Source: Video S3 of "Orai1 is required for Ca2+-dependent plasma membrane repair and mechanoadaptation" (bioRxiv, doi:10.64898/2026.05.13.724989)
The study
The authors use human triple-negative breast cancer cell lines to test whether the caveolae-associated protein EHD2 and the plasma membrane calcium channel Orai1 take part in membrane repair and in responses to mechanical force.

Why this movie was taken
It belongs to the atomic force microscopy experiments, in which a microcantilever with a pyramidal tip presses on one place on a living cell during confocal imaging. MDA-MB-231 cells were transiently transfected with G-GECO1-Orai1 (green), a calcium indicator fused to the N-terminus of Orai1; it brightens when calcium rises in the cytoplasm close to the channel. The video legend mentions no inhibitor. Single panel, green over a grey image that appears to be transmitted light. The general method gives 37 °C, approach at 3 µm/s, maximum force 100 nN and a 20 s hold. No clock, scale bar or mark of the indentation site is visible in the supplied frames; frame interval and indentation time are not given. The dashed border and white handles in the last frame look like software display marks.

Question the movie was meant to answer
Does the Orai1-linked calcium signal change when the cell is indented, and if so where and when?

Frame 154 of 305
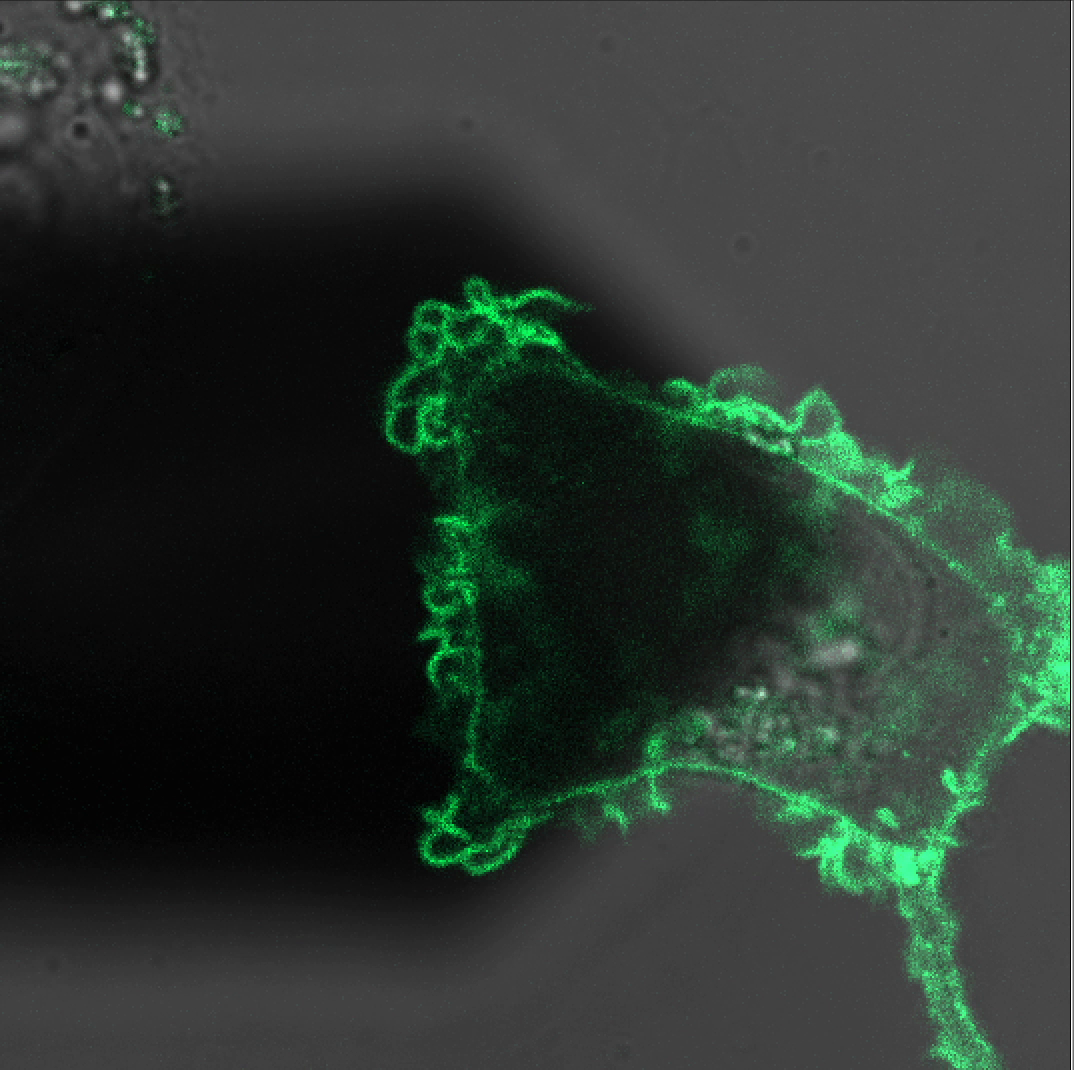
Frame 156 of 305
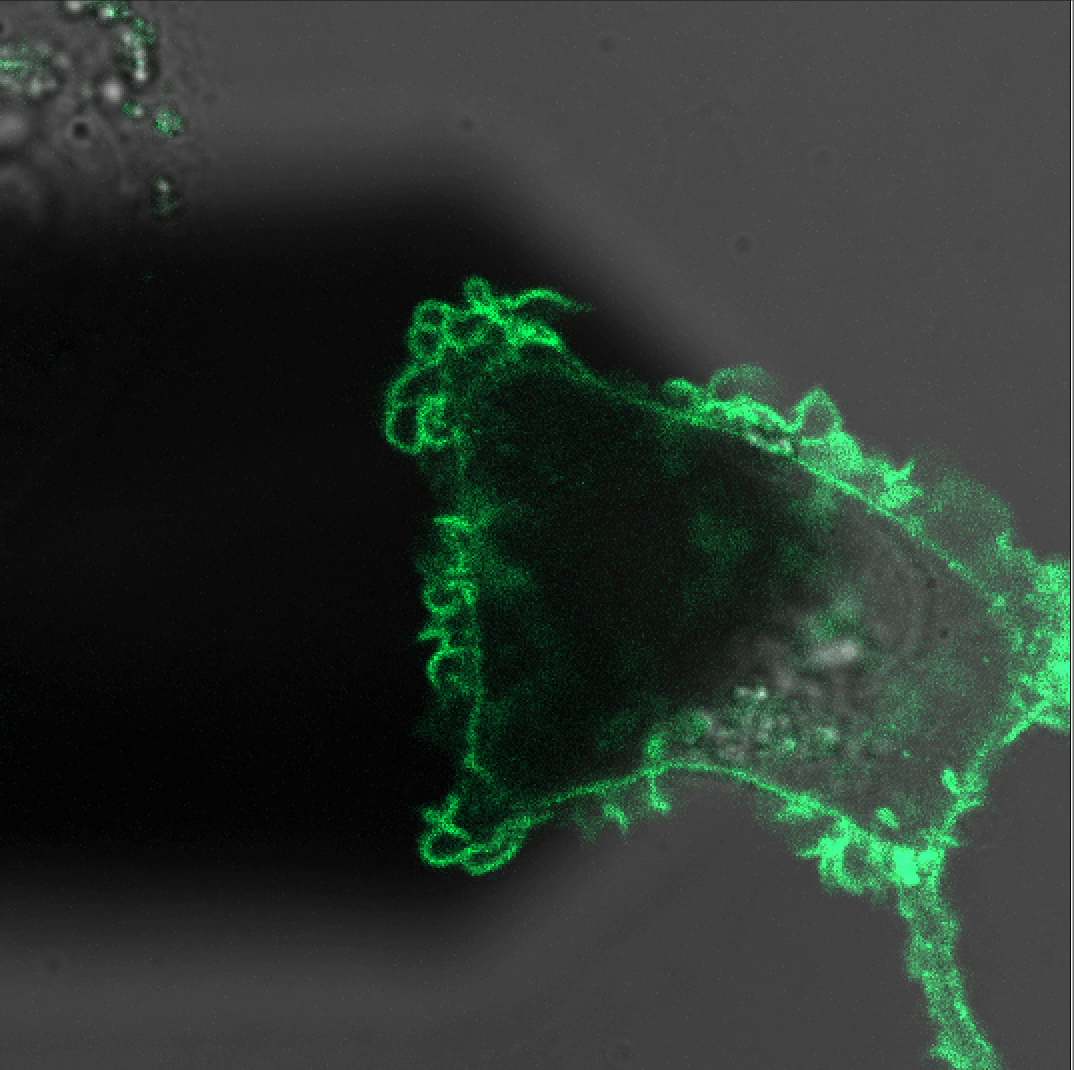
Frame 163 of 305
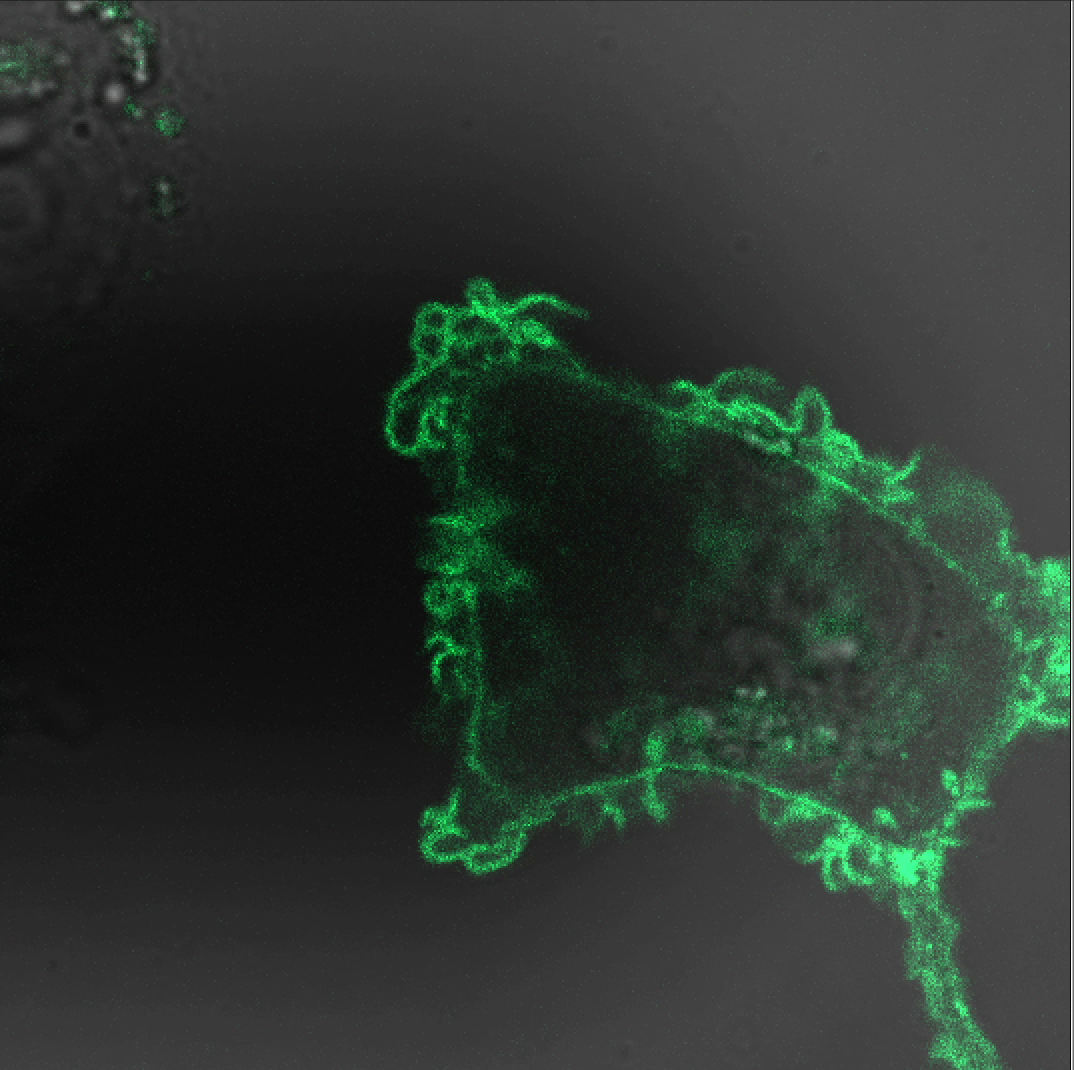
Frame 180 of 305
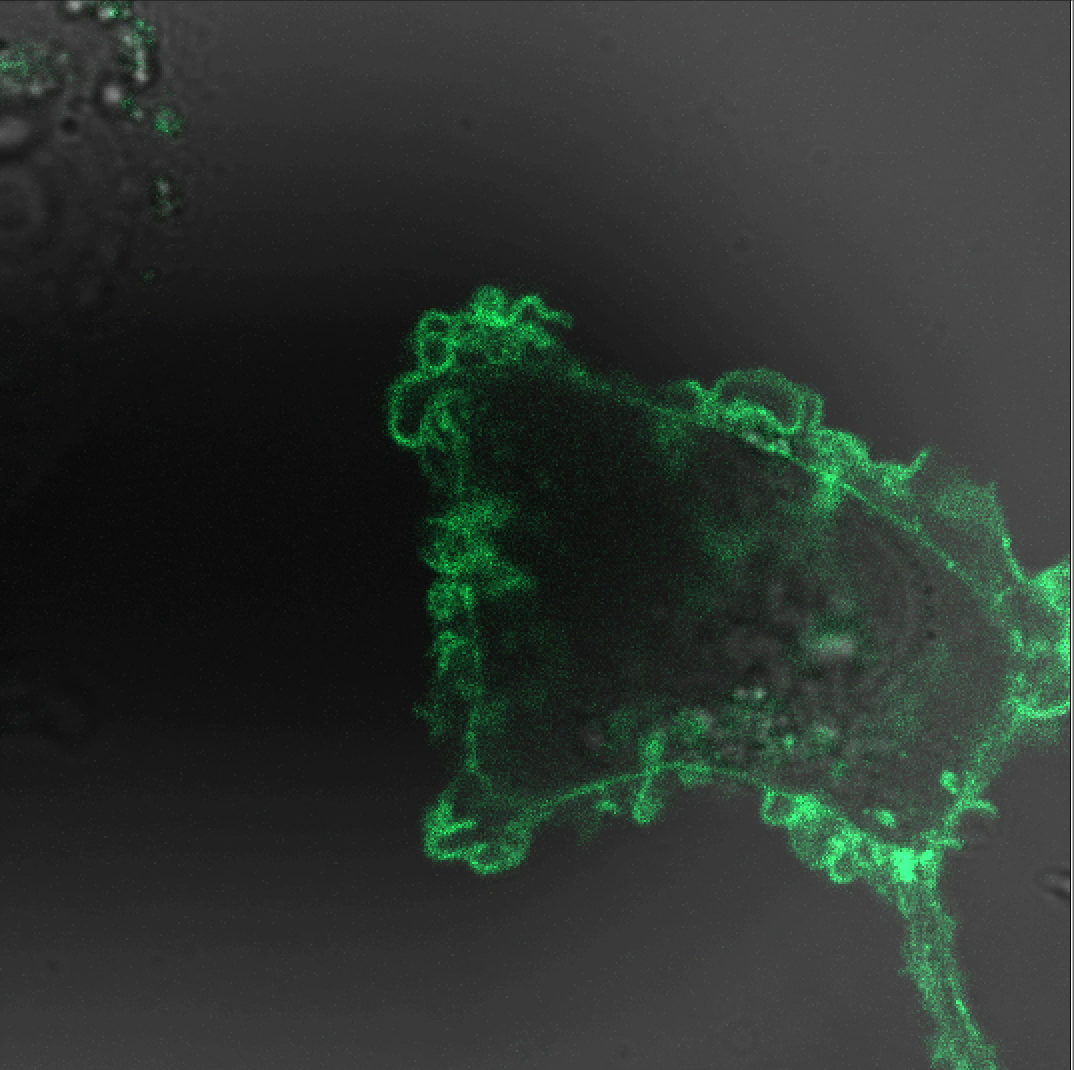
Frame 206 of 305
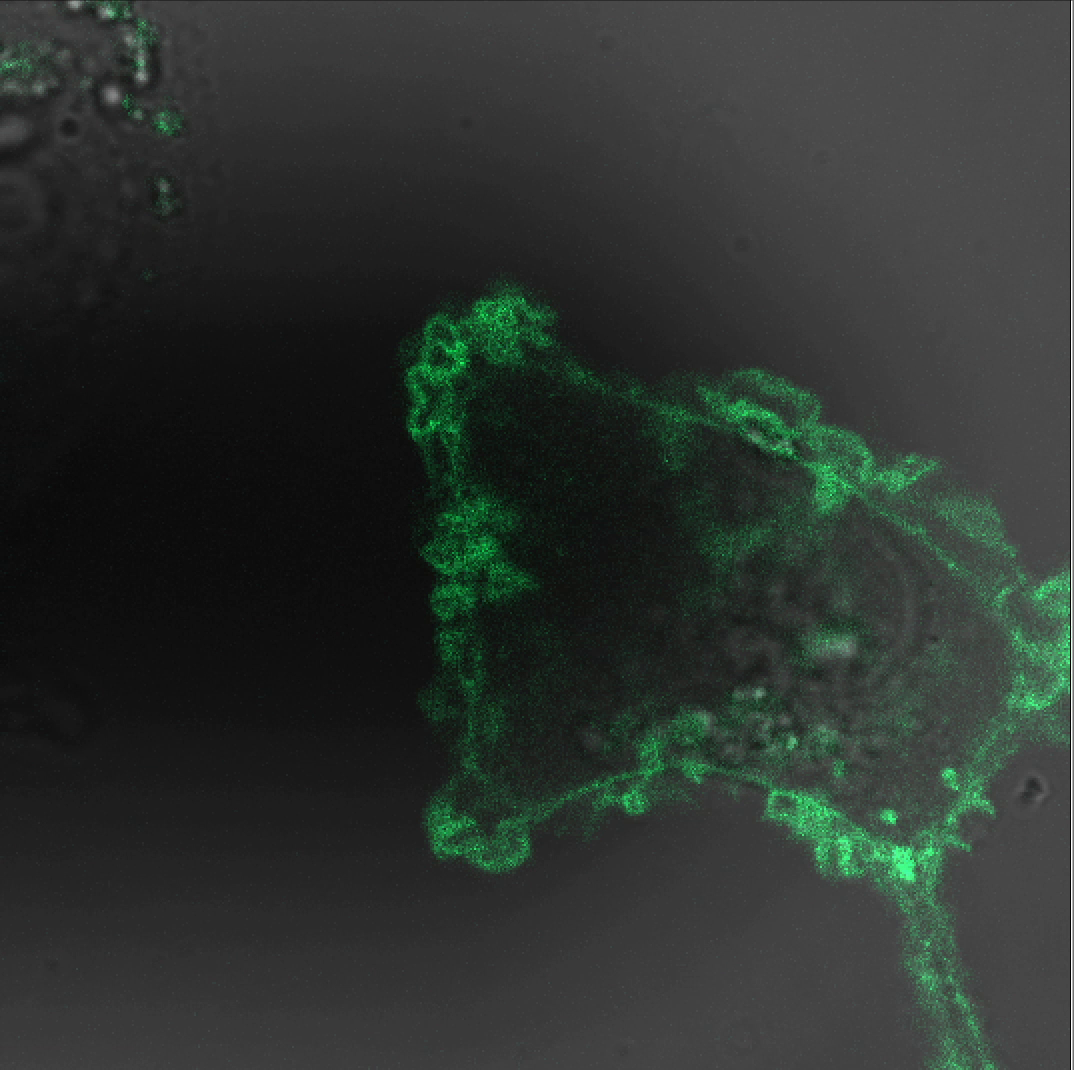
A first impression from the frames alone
Calcium near Orai1 outlasts the press, then falls in a shallow–steep–flat sequence and settles above rest. Frames: the tip's compact spot is gone by 154 and the lever is clearly raised by 163, yet G-GECO1-Orai1 stays bright on every margin. The decline is shallow to about 206, steep to about 231 and then nearly flat, with margins still brighter than before contact. Established: a partly saturated calcium sensor hides the first part of a fall, and store-operated entry can outlast its trigger. Inference: the shape could be sensor compression of a smooth decline, or a real end of influx near 206 (a leak resealing, stores refilling, Orai1 inactivating). Extra Orai1 from the fusion could itself prolong the rise.

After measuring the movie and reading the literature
Calcium glow outlasts the press, then drops late
In the one breast cancer cell filmed, a calcium sensor attached to the Orai1 channel stayed bright for several images after the pressing tip was lifted, then dimmed faster over most of the cell outline, and was still brighter than before the touch when the movie ended.

One cell, pressed once by a pyramidal tip, brightened over its whole outline; the question was how that signal ended. Calibration, channel block and a membrane dye are missing, so the cause is untested. Each real image is repeated for eight or nine frames, so the decline rests on 18 images. The tip's spot lasts four images, which with the 20 s hold suggests about 5 s per image; this clock is inferred.

The reported pattern is real in 1 of 1 cell. Margin brightness peaked at 11.5 times rest, was 67 of 84 units when the lever had lifted, fell slowly to 48 at frame 206, quickly to 25 at 231, and slowly to 18 at the end, 2.4 times rest. All six margin regions and the interior lose brightness fastest near frames 214-223. Two details were missed: a 13% step at lift-off, and a tail that is still falling except on the right margin. The concave margin also rises briefly. Drift, focus, clipping and the neighbouring cell do not explain the fast phase.

Could a saturating sensor produce this shape from a smooth decline? Not from a single exponential, which misses by at least ten times the noise. A more generous test was less kind to the idea of a real break. Allowing any decline that only slows down, any Hill sensor and any display gamma, misfit stayed above noise in four of six margin regions, but three of seven regions (upper right margin, process, interior) fit well if the sensor was almost exactly at its ceiling at the peak. I therefore put a true late loss of calcium supply at about even odds, and cannot name it: closing Orai1, a resealing wound, and the end of store or mitochondrial release would look alike. The fusion itself also adds Orai1.

Five movies with a cytosolic sensor limit the claim further. None keeps a raised tail (0 of 5). Half-peak came at 15-17 s in the three knockouts and about 33 s in coarsely sampled wild type; the rebuilt-EHD2 cell was lit in one image. CAV1-KO also falls slowly, then fast, then slowly, so that shape is no mark of the Orai1 sensor.

The paper does not report this recovery. Its Orai1-sensor data are baseline and peak only, and its indentation trace, with the cytosolic sensor, is at rest by about 60 s. It does plot EHD2 outlasting the press. Plateaus that fall when store-operated entry stops are known. I judge this a new case of a known kind; time courses from the 21 Fig. 4D cells would show whether it is typical.

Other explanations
1. Sensor at its ceiling hiding the start of a smooth, not necessarily exponential, fall (about 35%). For: 3 of 7 regions fit at 0.19-0.34 grey levels; peak is 11.5x rest. Against: needs a ceiling within 0.5% of the peak; 4 of 6 margin regions still misfit; a pure exponential fails.
2. Ordinary transient, only longer in this cell (overlaps with both of the above). For: CAV1-KO also falls slow-fast-slow (1, .89, .56, .21, .08, .03 at 5 s) and Fig. 4A is sigmoid; interior follows margins. Against: those traces reach rest within about 25-60 s, and 3 of 3 fit a smooth decline.
3. Extra Orai1 from the fusion prolongs entry (about 30% as a contributor). For: only this cell carries it and only it stays raised. Against: untested; n = 1.
4. Wound leak and resealing (about 25% as the supply). For: margins ruffle and loop with the rise. Against: no dye; margins far from the tip behave alike.
5. Tail is more sensor at the membrane or changed shape, not calcium (about 25%, tail only). For: single-colour sensor. Against: interior ends at 2.7x rest. Bleaching would make the tail an underestimate.
6. Focus, drift, display or lever optics (about 5% for the steep phase; possible for the step at 163).

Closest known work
Nearest: source preprint (opened), Fig. 4A: same line and indentation, cytosolic sensor, decline complete by about 60 s with no residue. What is left as new is only the recovery curve of the Orai1-linked sensor in one cell.
PMC13197774 (opened, passages): store-operated entry reaches a plateau and falls steeply when external calcium is removed; mitochondria affect clearance. Same principle; other cell line, no force.
PMC13192893 (opened, passages): Orai1-HaloTag single channels; describes Dynes et al. 2016, who made G-GECO1-Orai1. Same type of probe; not mechanical. Dynes 2016 itself was not found and not read.
PMC9527316 (opened, passages): wounded endothelial cells; no calcium decay curve in the passages read.
PMC5769656 (abstract only): wounding triggers calcium signals.
No paper with an Orai1-tagged time course after indentation was found; the search covers titles and abstracts only.

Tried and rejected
Rejected: single exponential in brightness (RMSE 3.8) and through a Hill sensor (2.6-3.7); clipping, drift, defocus and neighbour brightness as causes of the steep phase; a slow-fast-slow fall as peculiar to the Orai1 sensor (CAV1-KO).
Not rejected: any smooth slowing decline through a near-saturated sensor, in 3 of 7 regions. This lowered my confidence in a true late break.
A first cross-movie script failed and was redone with burned-in text masked.

